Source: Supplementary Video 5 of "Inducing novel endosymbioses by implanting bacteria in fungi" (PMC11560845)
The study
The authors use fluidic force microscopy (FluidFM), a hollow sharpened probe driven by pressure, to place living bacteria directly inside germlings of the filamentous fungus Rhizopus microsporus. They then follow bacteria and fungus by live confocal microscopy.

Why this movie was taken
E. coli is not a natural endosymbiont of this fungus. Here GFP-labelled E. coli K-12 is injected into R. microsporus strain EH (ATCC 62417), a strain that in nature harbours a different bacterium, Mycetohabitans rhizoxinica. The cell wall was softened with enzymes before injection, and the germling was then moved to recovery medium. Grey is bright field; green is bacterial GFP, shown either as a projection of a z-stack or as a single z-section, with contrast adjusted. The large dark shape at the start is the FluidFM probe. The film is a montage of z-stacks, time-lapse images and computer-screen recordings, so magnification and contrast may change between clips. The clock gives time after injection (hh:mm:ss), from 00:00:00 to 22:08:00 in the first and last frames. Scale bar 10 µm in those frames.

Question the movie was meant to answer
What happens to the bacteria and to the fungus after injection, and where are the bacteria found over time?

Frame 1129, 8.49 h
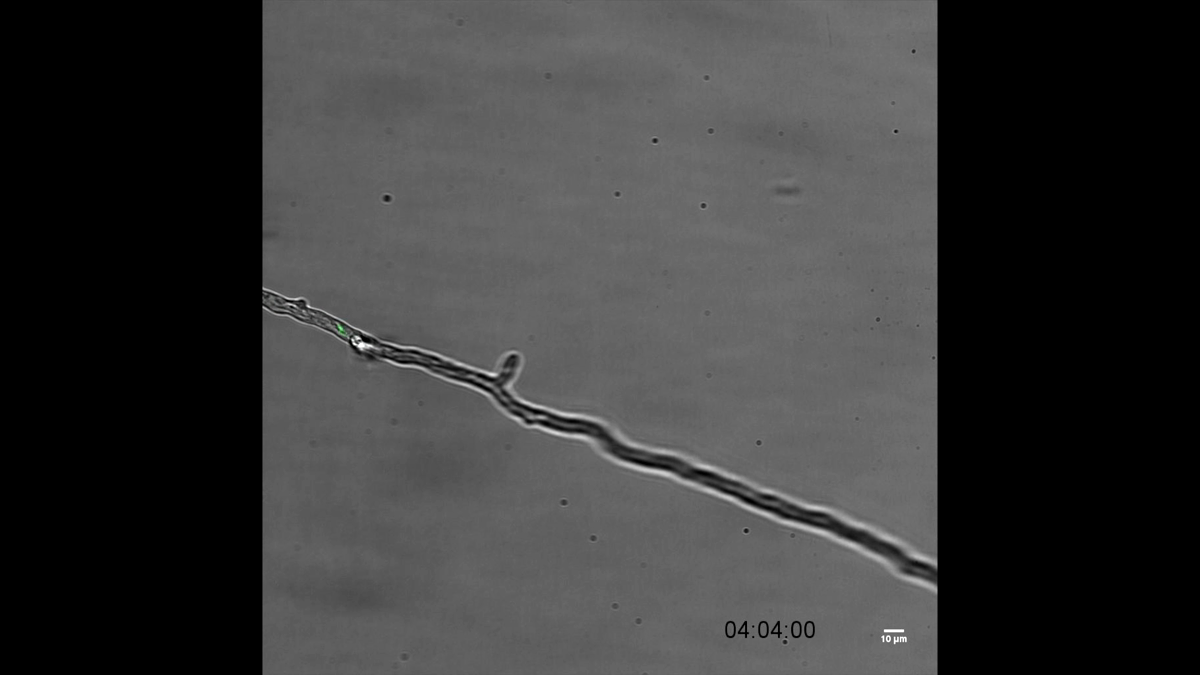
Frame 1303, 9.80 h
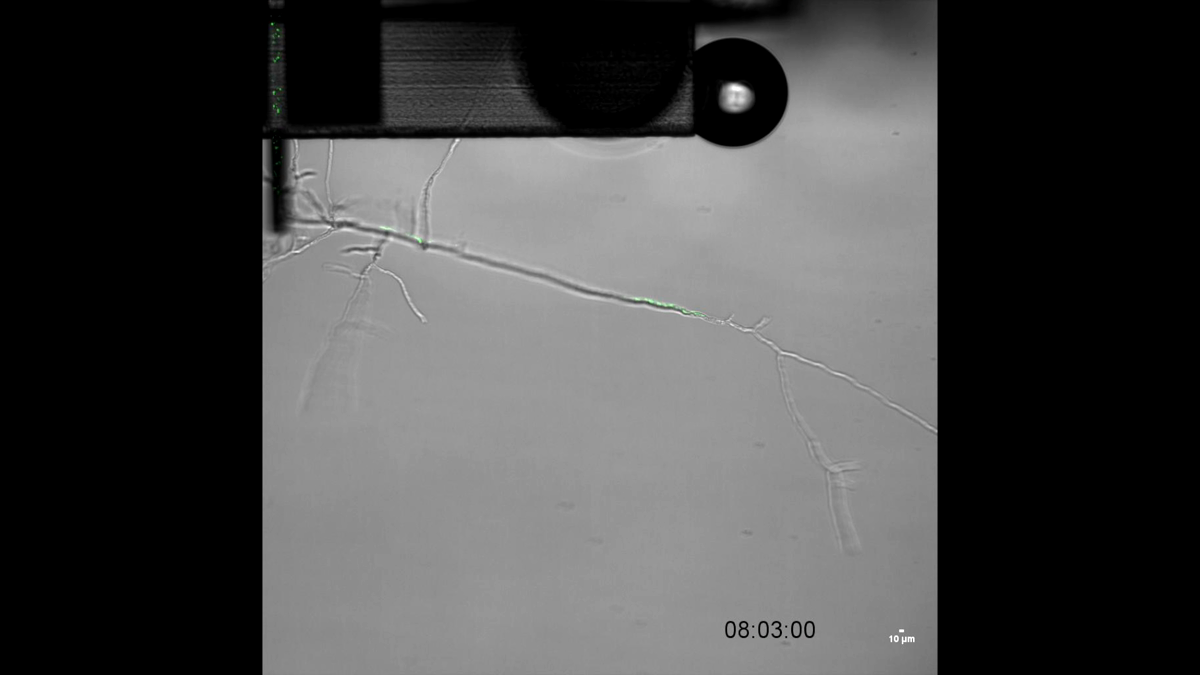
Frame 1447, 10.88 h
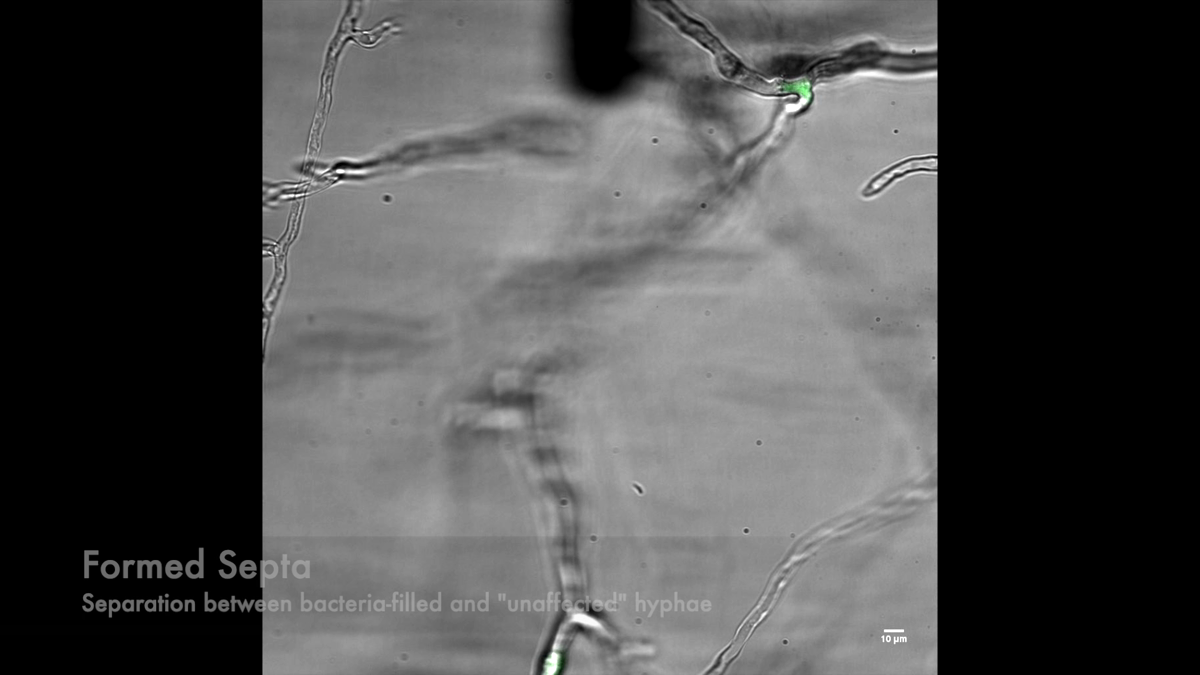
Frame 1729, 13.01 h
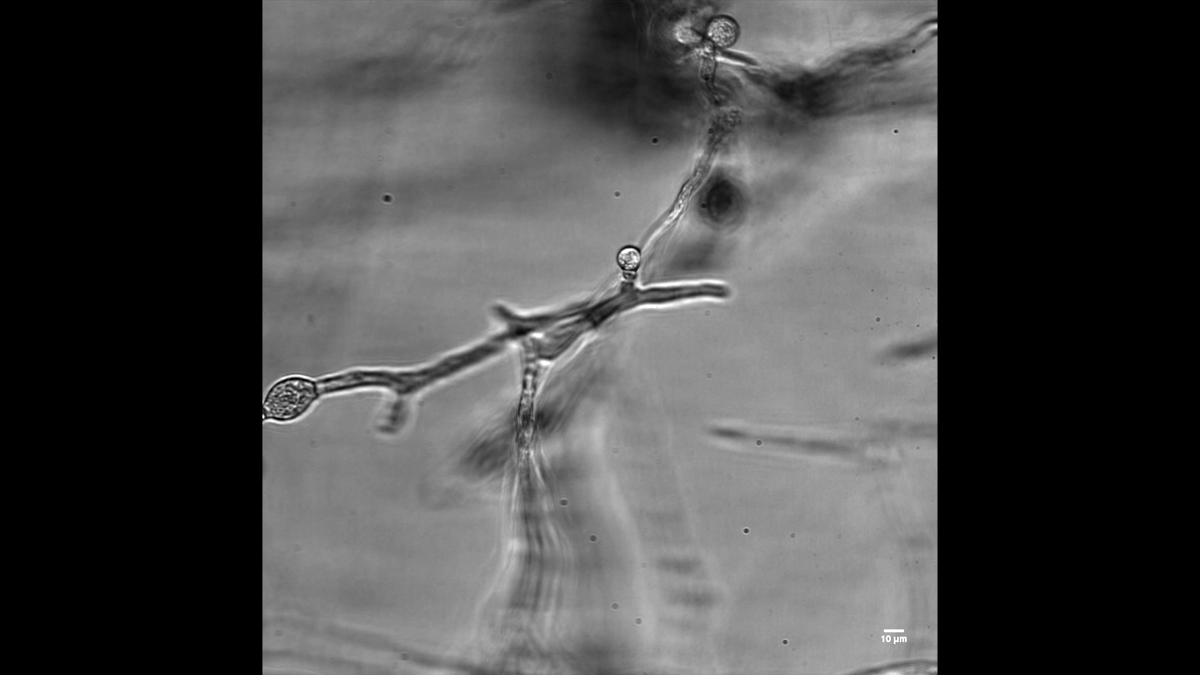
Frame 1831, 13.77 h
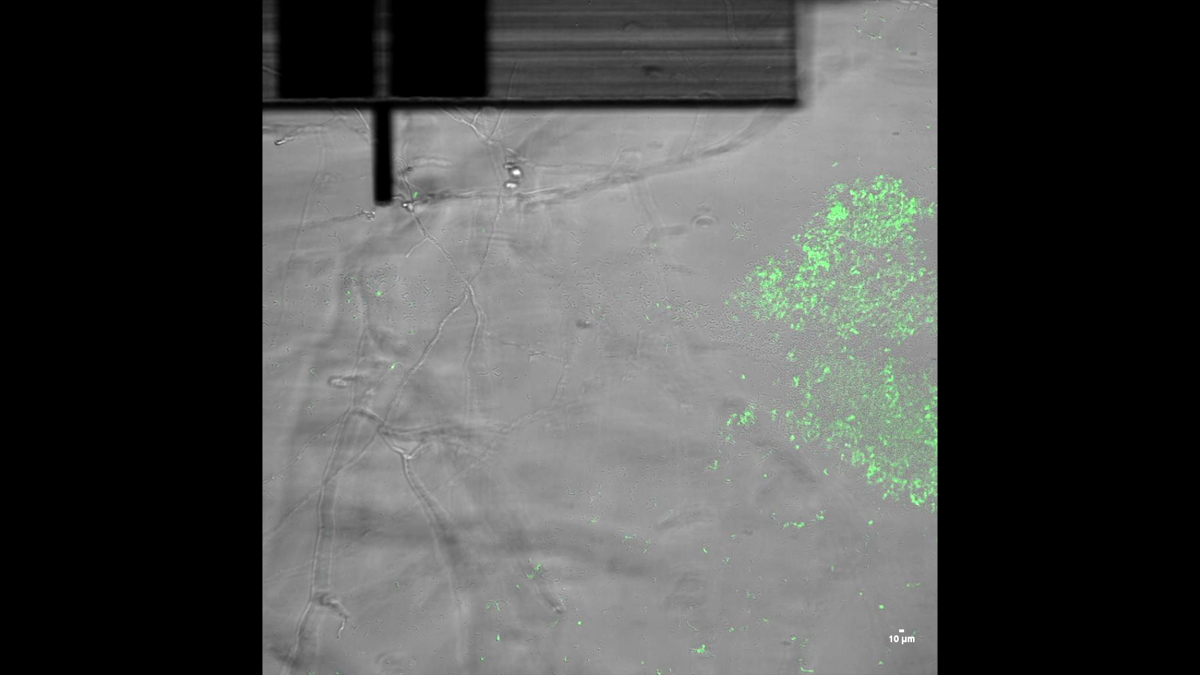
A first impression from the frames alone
A vigorous new branch arises just behind the bacterial column, bypassing the filled segment. No long side hypha is seen there at 08:03, but by 11:33 one leaves the main hypha shortly behind the column, and by 18:33 it carries many apparently GFP-free branches while the column stays in place. The germling did something similar earlier, when it abandoned its apex and grew from a site just behind it. Both cases fit loss of apical dominance, with cytoplasm and vesicles rerouted to a new tip behind a compromised stretch. Ordinary subapical branching could place a branch here by chance, so the bypass is inference.

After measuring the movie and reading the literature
Side branch behind bacteria: bypass not shown
A fungal thread partly filled by injected bacteria sprouted two side branches behind the filled stretch, but growth ahead of the bacteria was seen up to the last frame before they appeared and their positions fit chance, so a detour around the bacteria is not shown.

The question is whether a hypha partly filled by E. coli diverts growth into a branch behind the filled stretch. What would decide it is missing: the leading tip is out of frame, the long distal branch leaves the frame at 09:03, there is no uninjected or bead-injected control, and nothing marks vesicles. Cause and mechanism are untested, and everything concerns one hypha.

What is seen is clear. Contrast beside the hypha stays at control level until 09:03, rises threefold by 09:33 and fivefold by 10:03; the earlier clip shows nothing there. The branch sits about 160 µm behind the column, at the middle of the bacteria-free stretch. A second branch, not noted before, appeared opposite, about 50 µm behind the column. So two of two new branches lie on the near side.

If growth was rerouted, growth beyond the column should falter first. The measurements conflict. The one long distal branch I could follow grew at about 330 µm/h and then at least 180 µm/h up to 09:03, roughly two hours after the segment became dense. But two of two short distal laterals slowed to 0-13 µm/h as the new branches appeared. A short lateral on an older sister also slowed, then partly recovered, so this is ambiguous, and it counts against my reading.

Position carries no signal: two random sites in the bacteria-free stretch would come as near in 29% of draws, a test with little power. Branch A grew at 160-355 µm/h, the older sister at 120-260 µm/h. By 18:33 its subtree was thin and pale, though focus may contribute.

The claimed earlier parallel fails. When the germling abandoned its apex, the visible bacteria were near the probe and spore, and stalled tubes with new outgrowth also occur after M. rhizoxinica injection.

In Video 6 about two new hyphae arise beside the column, but at least three arise far from it. In Fig. 2a, at what I infer is one site, three of three marked septa lie near branches present hours earlier, so proximity can arise in the opposite order.

The paper reports septa, containment and normal growth of bacteria-free compartments, not branch timing or bypass in the passages read. The nearest known result is Rhizopus stolonifer, where an apical wound leads to a septum and a new branch beneath it. Only the trigger would be new.

I conclude: real branches, ordinary branching most likely (about 60%), bypass possible (about 20%), not shown.

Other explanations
1. Bypass branching caused by the bacterial column (about 20%).
For: 2 of 2 new branches lie behind the column; 2 of 2 distal laterals slow at that time; new hyphae appear beside the column in Video 6; a stub lies about 20-25 µm from a stained septum on the bacteria-free side there; Rhizopus stolonifer does this after wounding.
Against: the long distal branch grew at 180 µm/h or more until 09:03; branch A is 160 µm away; positions fit chance; the Video 6 stub is short; at least 3 new branches in Video 6 are far from the column.

2. Reverse order: septa settle near existing branches (about 10% as a general reason for proximity; cannot explain A and B, which are younger than the column).
For: Fig. 2a at 5 h 53 and 19 h 40 appears to be one site (branch spacings 120, 210, 415 versus 120, 205, 410 crop px); 3 of 3 marked septa lie near branches already there at 5 h 53. Same-site match is my inference.

3. The branch pre-existed out of focus (under 5%). Against: flat contrast to 09:03 and no trace in the earlier clip.

4. The earlier abandoned apex as a second example: rejected (0 of 1). The visible bacteria were near the probe and spore, far from the apex, as the new tip swelled. Stalled tubes with new outgrowth also occur in the two M. rhizoxinica injection movies, which suggests recovery from the procedure (inference).

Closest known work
Nearest: PMC7138781 (opened). In Rhizopus stolonifer, laser wounding of the apex led hyphae to place a septum about 69 µm from the wound, with new branches under it (39 of 91 hyphae, mean 20 min, 43 µm/h); the apical 500 µm can keep growing when cut off. Same: Rhizopus, back-up branching behind a compromised region, self-sustaining apex. Differs: laser wound, related species. What would be new here is only the trigger, an unwounded hypha with a bacterial column, and that causal step is untested.

PMC10746252 (opened, passages): R. microsporus forms septa around MTAL-deficient endosymbionts; no branching response in the passages read.

PMC11560845 is the source (opened).

Abstract openings only: PMC5261818, Aspergillus branching after neutrophil contact; PMC5519613, Aspergillus niger apices continuing after dissection behind them.

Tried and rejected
Repeated frames (1311, 1341, 1371 and similar) were not counted as time points. Pre-existing branch: none seen. Random-placement test: not significant, 2 branches only. Complete distal arrest before branching: rejected for the one long branch, but 2 of 2 short laterals did slow. Septum between column and branch: not resolvable at 2 µm/px. Later distal growth: not traceable. Seven literature searches found no bacterial column inducing branching (28-31 include eight searches in all, one of them on septa and one on trapping).

